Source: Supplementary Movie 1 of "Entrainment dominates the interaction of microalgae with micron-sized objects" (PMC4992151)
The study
The authors mix 1 µm polystyrene beads with the swimming green microalga Chlamydomonas reinhardtii (wild-type strain CC125, cell body about 10 µm, front-mounted flagella). They measure how the beads move at different algal concentrations, by sedimentation, by spreading of a bead band and by tracking single beads.

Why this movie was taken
It is an example from the single-bead tracking experiment. The suspension is in a 26 µm-thick Hele–Shaw chamber, in a Percoll medium matched to the density of the beads, under long-pass filtered light to avoid phototaxis. Phase contrast, 30x magnification, recorded at 25 frames per second. Single panel, no fluorescent marker. A coloured line drawn on the image is the path of one tracked bead; its colour gives the instantaneous speed (frame-to-frame displacement times frame rate), apparently yellow-green for slower and red for faster. The algal concentration is not stated for this movie. No scale bar, colour bar or clock is visible in the frames supplied; playback speed relative to real time is not stated.

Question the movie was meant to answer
How does a single passive bead move over time in a suspension of swimming algae?

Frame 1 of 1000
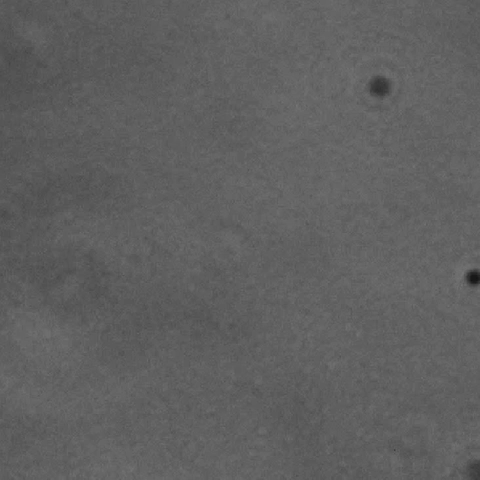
The system is a quiet fluid stirred by swimming cells. Chlamydomonas pulls itself forward with a breaststroke of two front flagella, known from other work to beat at about 50 Hz and drive the roughly 10 µm body at around 100 µm/s. At this scale viscosity dominates, so fluid moves only while something pushes it. Each passing alga drags some fluid along and sets up a wider flow that weakens with distance, more steeply between the close walls of this chamber, which is less than three cell bodies deep.

The 1 µm beads cannot propel themselves. Density matching largely removes sinking, and the filtered light avoids steering the algae, leaving thermal jiggling and algal flows to move the beads. The experiment asks how these combine: many small nudges, or rarer large displacements when a cell comes close.

The system is sparse at this instant. The few compact, featureless dark discs are most likely beads, since they lack the larger body and flagella expected of an alga; their differing sharpness and rings suggest different depths. No alga is recognisable here, and the faint broad shading could be out-of-focus cells or merely background. With no track drawn yet, one frame cannot show whether any bead is moving.

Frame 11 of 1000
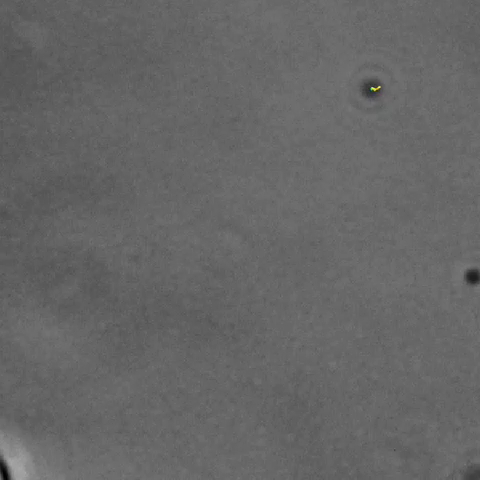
The tracked bead is wandering in small, irregular steps, as expected when water molecules jostle a 1 µm particle. Over about 0.4 s, if every recorded frame is kept, its net shift is less than its own apparent width, and its short path bends rather than running straight. From diffusion theory, thermal motion alone could carry such a bead roughly half a micrometre in that time. The neighbouring bead shifts much less, which argues against a common drift, although weak flow from unseen swimmers remains possible.

A much larger body now reaches the edge of the view, in the corner farthest from the tracked bead. Its curved dark margin and broad bright phase halo make it probably an alga, and its arrival within the last three frames fits active swimming. Most of the bead's displacement came before this arrival, and the bead shows no evident jump as the body appears, so this cell has not visibly moved it. Its flagella and heading cannot be seen.

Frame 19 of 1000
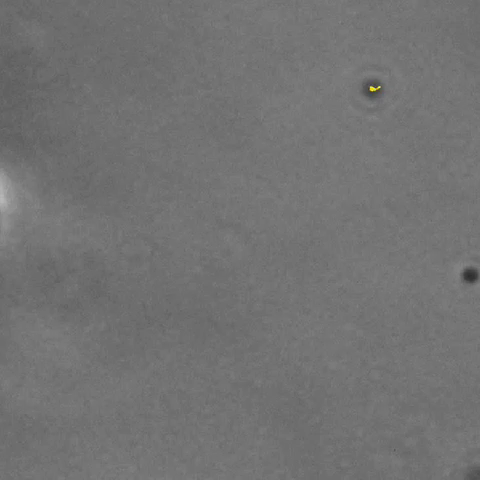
The large body is now almost certainly a swimming alga: from the corner where it appeared, it cruises along the edge of the view at a steady pace, its bright halo covering about half the field's side length. Pictures appear to renew every second movie frame, so any apparently uneven steps are not stop-and-go swimming. It advances by roughly one algal body length per picture. For a 10 µm body that is about 40 µm in all, or roughly 130–260 µm/s depending on true frame timing, the lower end being more typical of flagellar propulsion. The flagella are not resolved.

The tracked bead, far across the view, stays in place and folds its path back on itself. The other bead shifts slightly, but not together with it. Thermal jostling suffices; any flow from this alga is probably too weak at this distance to stand out. Swimming nearby is therefore not enough: how close the cell passes seems to matter.

The 0.4 s I gave earlier may be only half that if each picture is duplicated.

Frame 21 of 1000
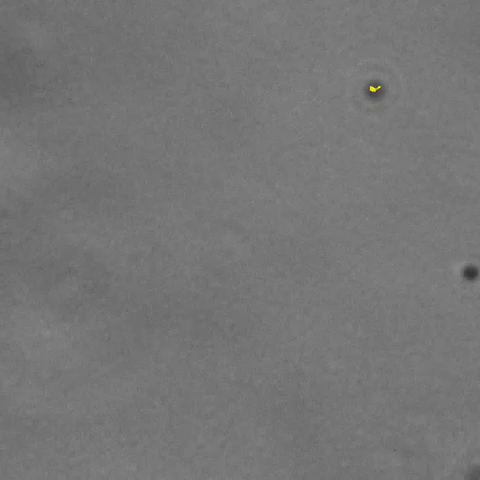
The alga has left the observed region, and the tracked bead has ended the visit almost where it was. Only a sliver of the cell's halo remained at the edge beforehand, and the next picture lacks it, so a small outward movement is enough to explain the loss. The cell probably swam on just outside the view; its flagella and any turn remain unseen.

The bead's path is still a small knot with no lasting shift. The neighbouring bead moves by only a fraction of its width, within what thermal jostling could produce. Because viscosity damps fluid motion almost at once, an alga leaves no coasting wake, and any flow it causes fades as it moves away. Theory also predicts that a swimmer passing at a distance carries a particle around a nearly closed loop, giving little net displacement. This path is too short and noisy to show such a loop, but it fits a distant pass having little lasting effect.

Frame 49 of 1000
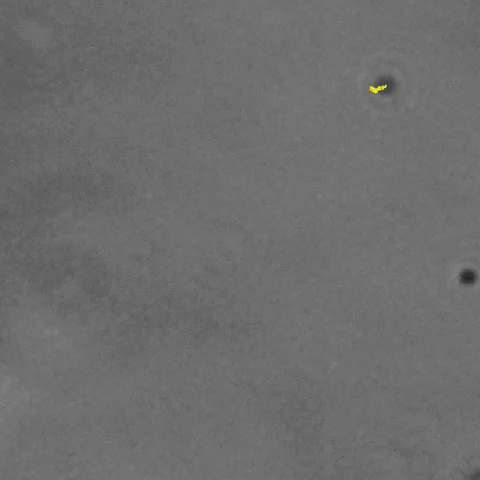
With no swimmer in view, the system is back to thermal wandering, and the tracked bead now drifts out of its earlier knot. It stays almost in place for the first half of the interval. It then moves away from the knot in several small steps, ending about half its apparent width from where it was. The speed code shows no fast run.

The neighbouring bead shifts less and in roughly the opposite direction, so bulk drift of the fluid is unlikely. Diffusion theory predicts about a micrometre of displacement over this time (0.6–1.1 s, depending on picture duplication), so molecular collisions suffice. A run of steps in one direction is expected by chance in a random walk and does not require a push. Weak flow from algae outside the view cannot be excluded.

This stretch therefore serves as a near-thermal baseline against which a close encounter with an alga should stand out.

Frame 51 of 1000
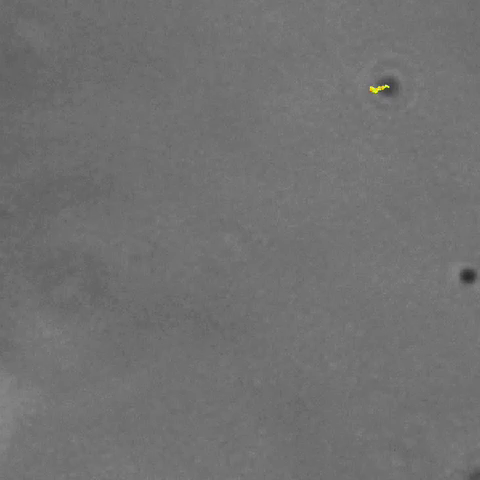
The tracked bead is still making small thermal steps. Its path lengthens by only a small fraction of the bead's apparent width over this very short interval (0.04–0.08 s), and the neighbouring bead stays essentially in place, so neither bead shows a push from flow.

Another alga may be approaching on the side of the view farthest from the beads. A faint, broad brightening has strengthened at that edge, as expected if the outer phase halo of a cell just outside the view reaches in ahead of its body. This is a tentative reading: there is no dark cell margin or flagellum, and uneven background could look similar. If it is a swimmer, it could be a new cell or the earlier one returning; nothing here tells them apart. It would still be many bead widths from the tracked bead, where its flow should be weak, so the bead's quietness does not argue against it.

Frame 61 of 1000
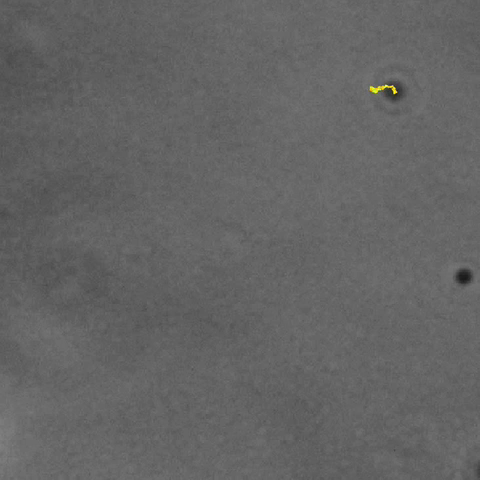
The suspected swimmer seems to have passed just outside the view rather than coming in: the glow at the far edge strengthens at first, slips a little along the edge, then fades to about half, without a cell margin ever appearing. Rising and fading relative to its surroundings fits a halo moving past better than fixed uneven lighting, so a passing alga is now likelier, though still inferred.

The tracked bead shows no evident response. It first continues in its earlier direction, then bends sharply and moves roughly sideways to it, for a net shift of about a third of its apparent width. This loss of direction supports the earlier run being chance, because thermal collisions give a bead no lasting memory of its heading. The neighbouring bead barely moves until a small late step, partly opposed to the tracked bead's shift, so a shared current is unlikely. Both shifts are within thermal expectation for 0.2–0.4 s, although a weak contribution from the distant swimmer cannot be excluded.

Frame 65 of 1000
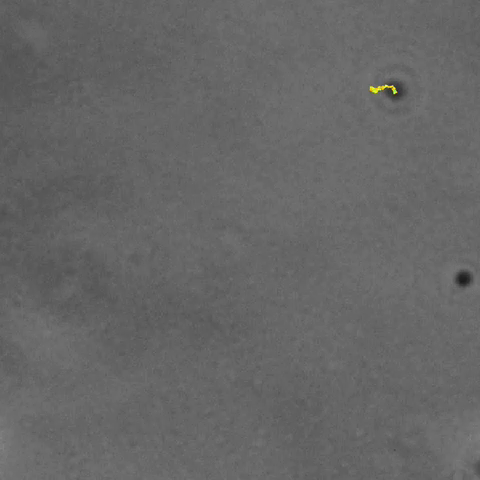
A second swimmer may now be nearing the beads' own side of the view, while the earlier one at the far edge seems to be moving further away. A weak, broad glow strengthens in the corner beside the partly visible dark disc at the border, probably another bead, while the far-edge glow keeps fading. A phase halo reaching in ahead of an alga could explain this, but no cell margin or flagella are visible and the change is faint, so the reading is tentative.

The tracked bead hardly moves, and its newest path segments are coded slow. The neighbouring bead, closer to the glow, shifts about a tenth of its apparent width toward that corner. Flow from an approaching cell could contribute, but thermal jostling over 0.08–0.16 s could readily produce a larger step. Nothing here yet requires an algal push. If a cell does enter on this side, it could come closer to the beads than the earlier passes did.

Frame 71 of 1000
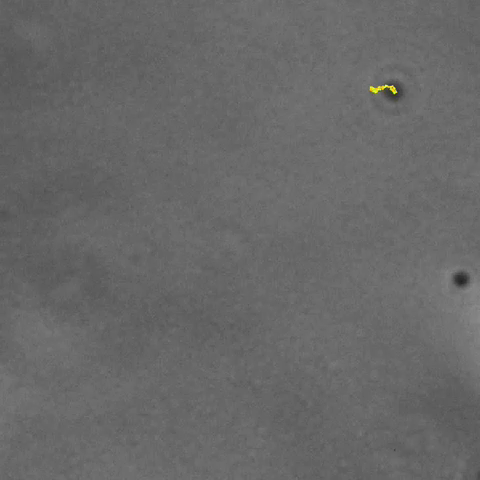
The probable second alga seems to be passing just outside the view, along the beads' own side. The glow fades from the corner, then appears and strengthens at the edge just beside the neighbouring bead, with a darker band behind it. A phase halo that shifts along the edge this quickly fits a swimmer better than fixed uneven lighting, so last note's reading gains support. The cell's margin and flagella remain out of sight, so its distance and heading are guesses.

The neighbouring bead, nearest to this glow, first moves slightly along the edge, then reverses and ends about a sixth of its apparent width inward, away from that edge. Flow around the alga could contribute, but thermal collisions alone can move a 1 µm bead this far in 0.12–0.24 s, and its reversal shows no sustained push. The tracked bead, farther away, barely moves. If the swimmer comes closer, the neighbouring bead should show it first.

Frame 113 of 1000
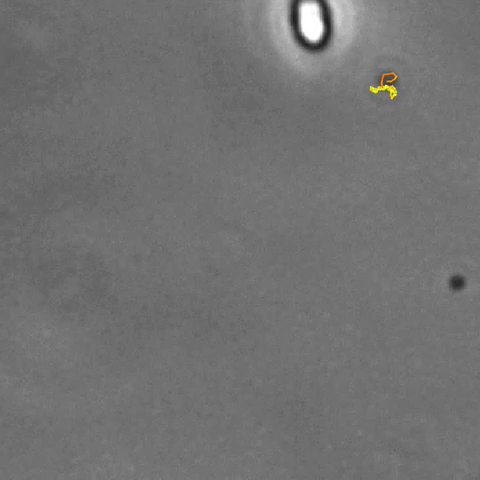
Swimmers now cross the view, and one draws the tracked bead around a loop, the first motion clearly above its thermal baseline. The alga suspected beside the neighbouring bead does enter, then crosses toward the far side, where a second cell joins it briefly. Another alga enters from the near corner and swims steadily, about 0.6 body lengths per picture, passing roughly one body length from the tracked bead. The bead had stayed in its knot until this pass. It then moves in the cell's direction, sideways away from it and back, in long segments coded faster.

The nearly closed loop, about one bead width across, is what theory predicts for flow around a passing swimmer: the body and the beating flagella (unresolved) probably push and pull fluid in turn, so most displacement cancels. The neighbouring bead, more than one body length from both passing cells, shifts only a fraction of its width, so the flow is local. No contact or capture is visible.

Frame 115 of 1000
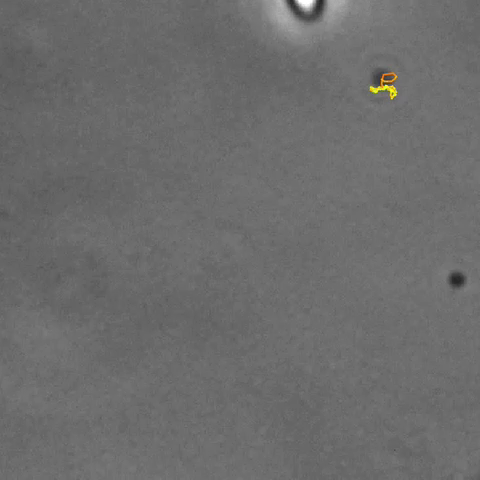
The alga swims out of view while the tracked bead completes its loop, drawn back toward the line along which the cell has just passed. The cell advances by roughly half a body length, leaving only its rear end at the edge. The bead's newest movement is still coded faster than its thermal baseline, so the flow around the departing swimmer probably still acts on it. Chlamydomonas is known to swim as a puller, drawing fluid toward itself along its axis, and inward motion behind the cell fits that pattern.

The path now crosses its own outgoing leg, and the bead lies only a fraction of its width from where the loop began. This strengthens the earlier reading: a fast excursion, but little net transport.

The neighbouring bead shifts perhaps a sixth of its width, roughly in the cell's direction of travel. Weak flow could contribute, but a single thermal step cannot be excluded.

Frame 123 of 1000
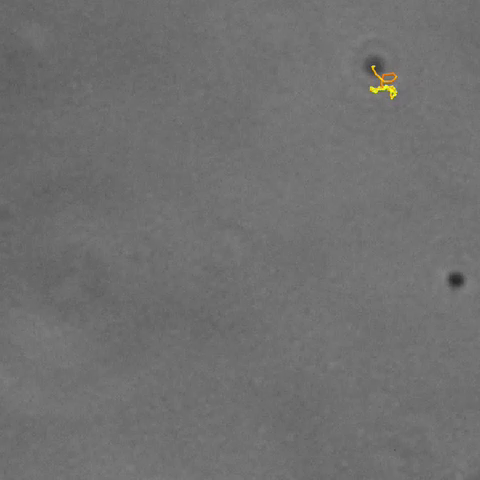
The tracked bead leaves the loop and moves after the departed alga, so the encounter now carries it to a new place. The cell is gone by the next picture, leaving only a trace of its halo at the edge. The bead travels nearly its apparent width in a consistent direction, forward along the cell's heading and inward toward its path. The segments are coded slower than in the loop but mostly faster than the baseline, and the last one is short and bends. Inward flow behind a puller, weakening as the cell recedes, could explain this slowing, with thermal steps taking over; chance may contribute to the straight run.

This corrects my earlier reading of little net transport: the bead now sits about one width from where the loop began. In theory, imperfect closure of such loops, plus thermal wandering between them, lets repeated encounters enhance spreading.

The neighbouring bead only jiggles without lasting shift, which argues against a common drift.

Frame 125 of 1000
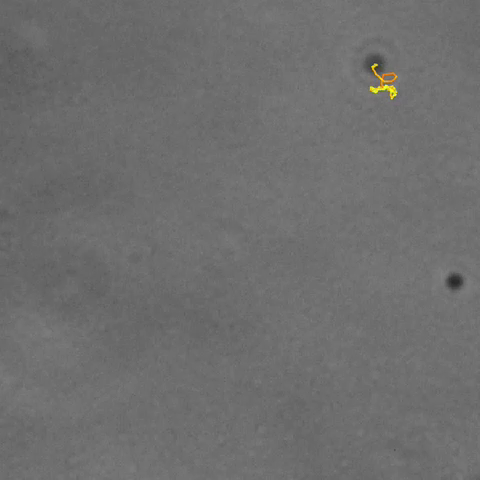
The tracked bead has dropped back towards its thermal baseline and is keeping the position the encounter gave it. Its newest path segment is short, about a sixth of its apparent width, and is coded slow. It turns to the side rather than continuing along the run after the departed alga. This supports the earlier reading that flow behind the swimmer faded as the cell receded, although one or two steps cannot fix when that flow ended.

The bead neither coasts on nor springs back. With inertia negligible, it moves only while fluid or molecular collisions push it, and nothing in the medium pulls it back to its old place. The roughly one-width displacement therefore becomes the starting point for new thermal wandering.

The neighbouring bead shifts about a tenth of its width in roughly the opposite direction, so a shared current is unlikely. No alga is recognisable in view, though weak flow from cells outside it remains possible.

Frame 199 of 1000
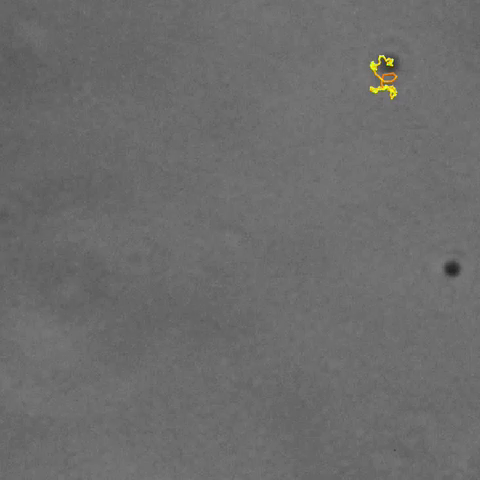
The system is back in its thermal state, and the tracked bead wanders away from where the alga left it. It first jiggles in a small knot for about a third of the interval, then takes an arching path sideways and ends in a second knot, nearly one apparent width from its start. No segment of this new path is coded as fast as the loop, and no alga is recognisable in view, so molecular collisions suffice; weak flow from distant cells cannot be excluded.

The neighbouring bead wanders out of step: it drifts slightly toward its nearby edge, then nearly one width inward, partly returns, and moves about two-thirds of its width along the edge late on, while the tracked bead is already lingering. Its inward drift also opposes the tracked bead's sideways move. A common current is therefore unlikely.

This contrast shows what a close pass adds. The post-loop run carried the bead a similar distance in roughly a ninth of the time (this interval lasts 1.5–3 s). Random steps largely cancel, while flow around a nearby swimmer briefly pushes in a consistent direction.

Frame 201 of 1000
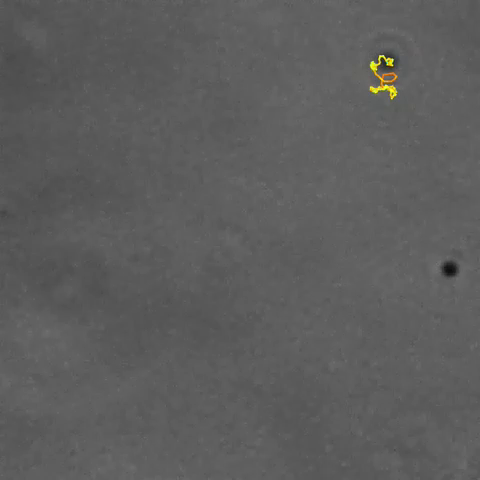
The system stays in its thermal state. The tracked bead remains within its newest knot, and its path gains no clear extension over this very short interval (0.04-0.08 s). The neighbouring bead shifts about a seventh of its apparent width inward, away from the nearby edge. Molecular collisions can readily produce a step of that size, and since the tracked bead does not move with it, a shared current is unlikely. No alga is recognisable in view. The darkening affects the whole field at once, so it is probably a change in illumination or video encoding, not a passing swimmer's halo.

A broad ring is now clearer around the tracked bead, as expected for a particle out of focus. It is probably also wandering in depth, which the drawn path cannot record. The ring sharpens together with the overall image change, though, so it does not show that the bead changed depth just now.

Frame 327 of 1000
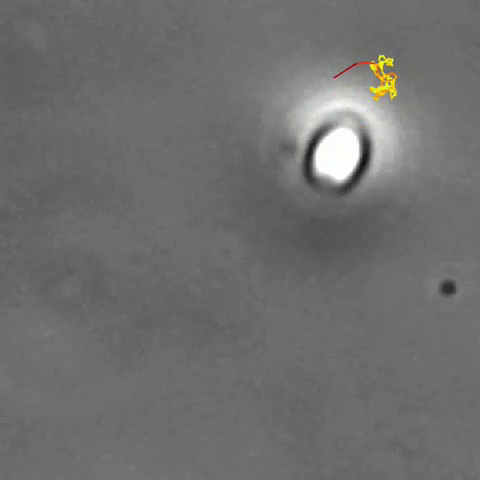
A swimming alga has now caught the tracked bead and is carrying it, the strongest push so far. The cell enters from the beads' own side and swims across the old knot. The bead leaves the knot ahead of it, first about one body length in front and then close beside the front of the body. The blurred dark spot at the cell's flank is almost certainly this bead, followed there picture by picture; the drawn path stops behind it. The bead has gone about six apparent widths from the knot, and in the last two pictures it moves as fast as the cell, roughly nine-tenths of a body length per picture. A bead that keeps pace with a swimmer is probably held in the slow fluid beside its surface or swept along by the flagella; contact and flagella are unresolved.

Before this, the bead wandered back across its old loop to its earlier knot and returned. One alga crossed the far side without an evident jump. Another cut the near corner within about two body lengths, after which the bead made only short, moderately fast steps. The neighbouring bead drifted about one width along the edge, without a comparable jump, so the capture is local.

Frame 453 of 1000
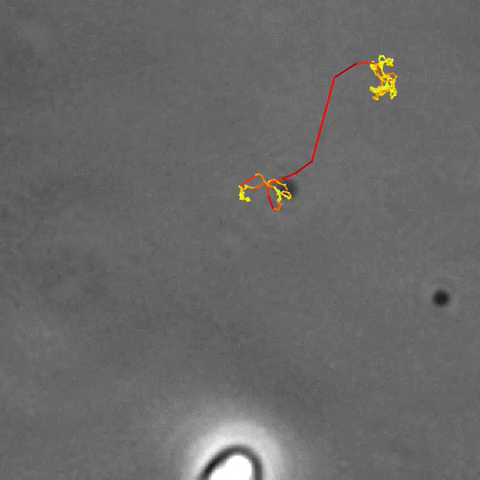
The alga has carried the tracked bead to a new place and left it behind. The cell covers the bead for one picture; in the next, the bead reappears about one body length behind it, then follows the departing cell in shortening steps and settles into a new knot. In under a second it travels about ten apparent widths, nearly three algal body lengths. The carry thus seems to have two parts: a ride beside the body, then a pull in the fluid drawn in behind it. The longest straight segment only bridges the pictures in which the bead was lost beside or under the cell. In a high-magnification movie of the same experiment, a bead met by the front of an alga likewise slides round its flank and is left at the rear.

The bead then jiggles while another alga shows several body lengths away. Two closer passes follow. One alga crosses about one body length from the bead, which swings aside and then moves along the cell's heading, back about two and a half widths. A later one passes at about one and a half body lengths and drives a fast loop ending within a width of its start; this is the cell now at the edge. Between them, an alga crosses directly over the neighbouring bead, which barely shifts, probably because the two lie at different depths. One capture thus outweighs all the earlier wandering.

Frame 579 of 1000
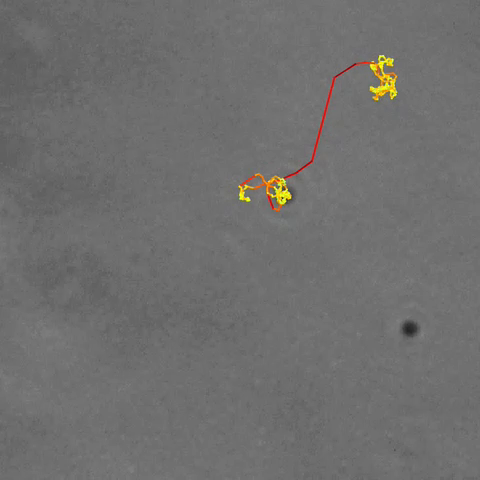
This time swimmers move the neighbouring bead, while the tracked bead goes back to thermal wandering. Two algae enter in file from the beads' own side. The first swims straight over the neighbouring bead and the second passes it less than one body length away. During these passes the bead shifts a little over one apparent width inward and along its nearby edge in 0.2–0.3 s, and afterwards mostly drifts slowly. Diffusion theory would make so large a shift very unlikely, and its timing ties it to the two cells, although their separate shares cannot be told apart. The tracked bead, more than two body lengths from both, shifts by under one width, roughly the opposite way and in mostly slow-coded steps, so the push is local and not a common current.

One further alga then enters at the edge nearest the old knot, turns, and travels to and along the far edge, never leaving the view completely until the end. It comes within about two body lengths of the tracked bead without an evident jump. The tracked bead ends less than half a width from its start, showing how capture is followed by long local wandering.

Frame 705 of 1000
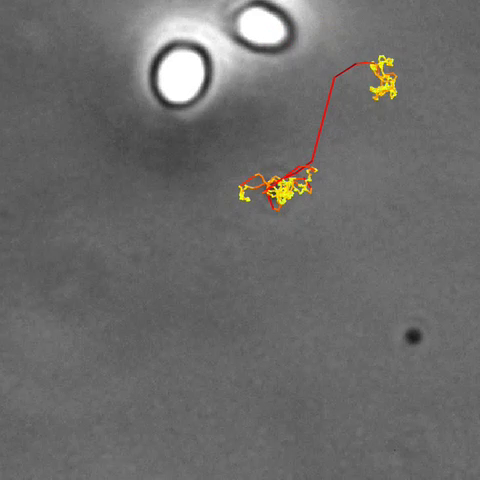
Algae now visit this region repeatedly, but the tracked bead is thrown only once. Two cells appear together at the far edge; one leaves and the other crosses the field, about three body lengths from the bead, which continues its slow-coded thermal wandering. Another alga later comes within about two body lengths. The bead makes a few moderately fast steps around this time, ending about one apparent width from where it began, so weak algal flow may be adding to the collisions.

The strong event comes last: a nearly straight, fast-coded run of about three bead widths, back across its older knot. Its cause is in view. While a first alga lingers more than two body lengths away, a second enters from the opposite side and swims straight across the knot, briefly covering the bead. When the cell has passed, the bead lies on the far side of the knot, thrown against the cell's heading. The flagellar power stroke sweeps fluid backward along the cell's sides, so this probably moved the bead; flagella and contact are unresolved. This cell is the one leaving at the edge now. The neighbouring bead hardly moves during the pass, so the push was local. By reversing earlier displacement, it shows that successive algal kicks need not add up in one direction.

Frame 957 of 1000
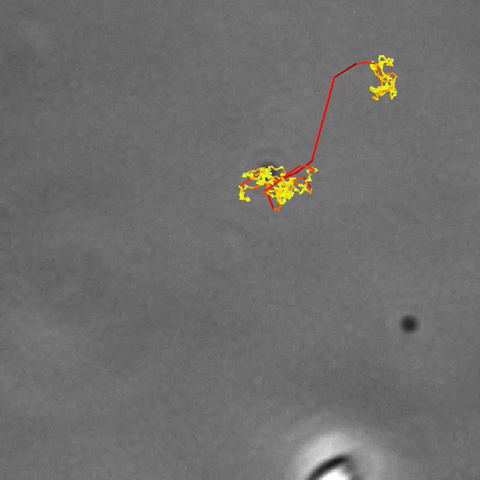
Swimmers now strike the neighbouring bead twice, while the tracked bead returns to slow wandering. After its last kick the tracked bead drifts about one and a half apparent widths back while one of the two algae lingers, turning, at the far side. A new alga then crosses the view and brushes past the neighbouring bead within half a body length. The neighbouring bead jumps and keeps moving after the cell for nearly two widths, broadly the cell's heading. Later another alga passes it just as closely on its other side and throws it about one width back, against that cell's heading. Both shifts coincide with visible close passes, so local algal flow explains them better than a shared current.

The tracked bead, more than two body lengths from both passes, makes no long, fast run. Around the second pass it moves about one width sideways in slow-coded steps, more than diffusion usually gives in that time, so weak flow may have added to collisions. Over the longer remainder it folds back about one and a half widths into a dense knot, while a halo sliding along the beads' own edge marks an alga swimming just outside the view. Molecular collisions suffice for this wandering. Another alga now enters at an edge about five body lengths away, with no evident jump.

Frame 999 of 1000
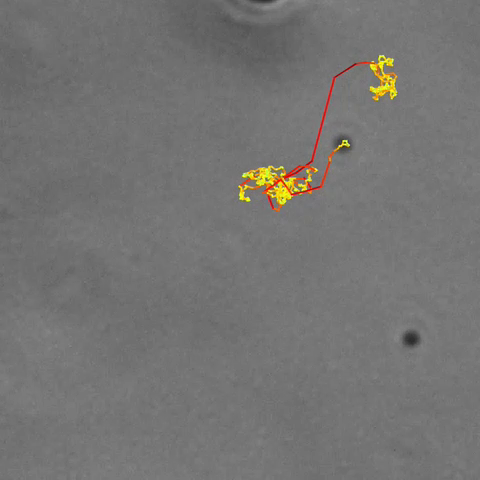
A swimming alga makes another close pass and leaves the tracked bead in a new place. The cell sweeps in from the far side at about one body length per picture, roughly 130–260 µm/s depending on true frame timing, and passes straight over the old knot and the bead. A dark spot at the end of the path then emerges within half a body length of its rear flank; this is the bead.

The bead goes first sideways, then forward and inward behind the cell, in fast-coded segments that slow as the cell departs. Its net shift is about four apparent widths, just over one body length. The cell outruns it, so flow pushing it aside and drawing it in is likelier than sustained carrying, though brief flagellar contact cannot be excluded.

The bead then jiggles slowly while a different alga, in view before the first has left, skirts the edge over two body lengths away. The neighbouring bead creeps less than one width, roughly the opposite way. Transport here is thus thermal wandering punctuated by local algal kicks.

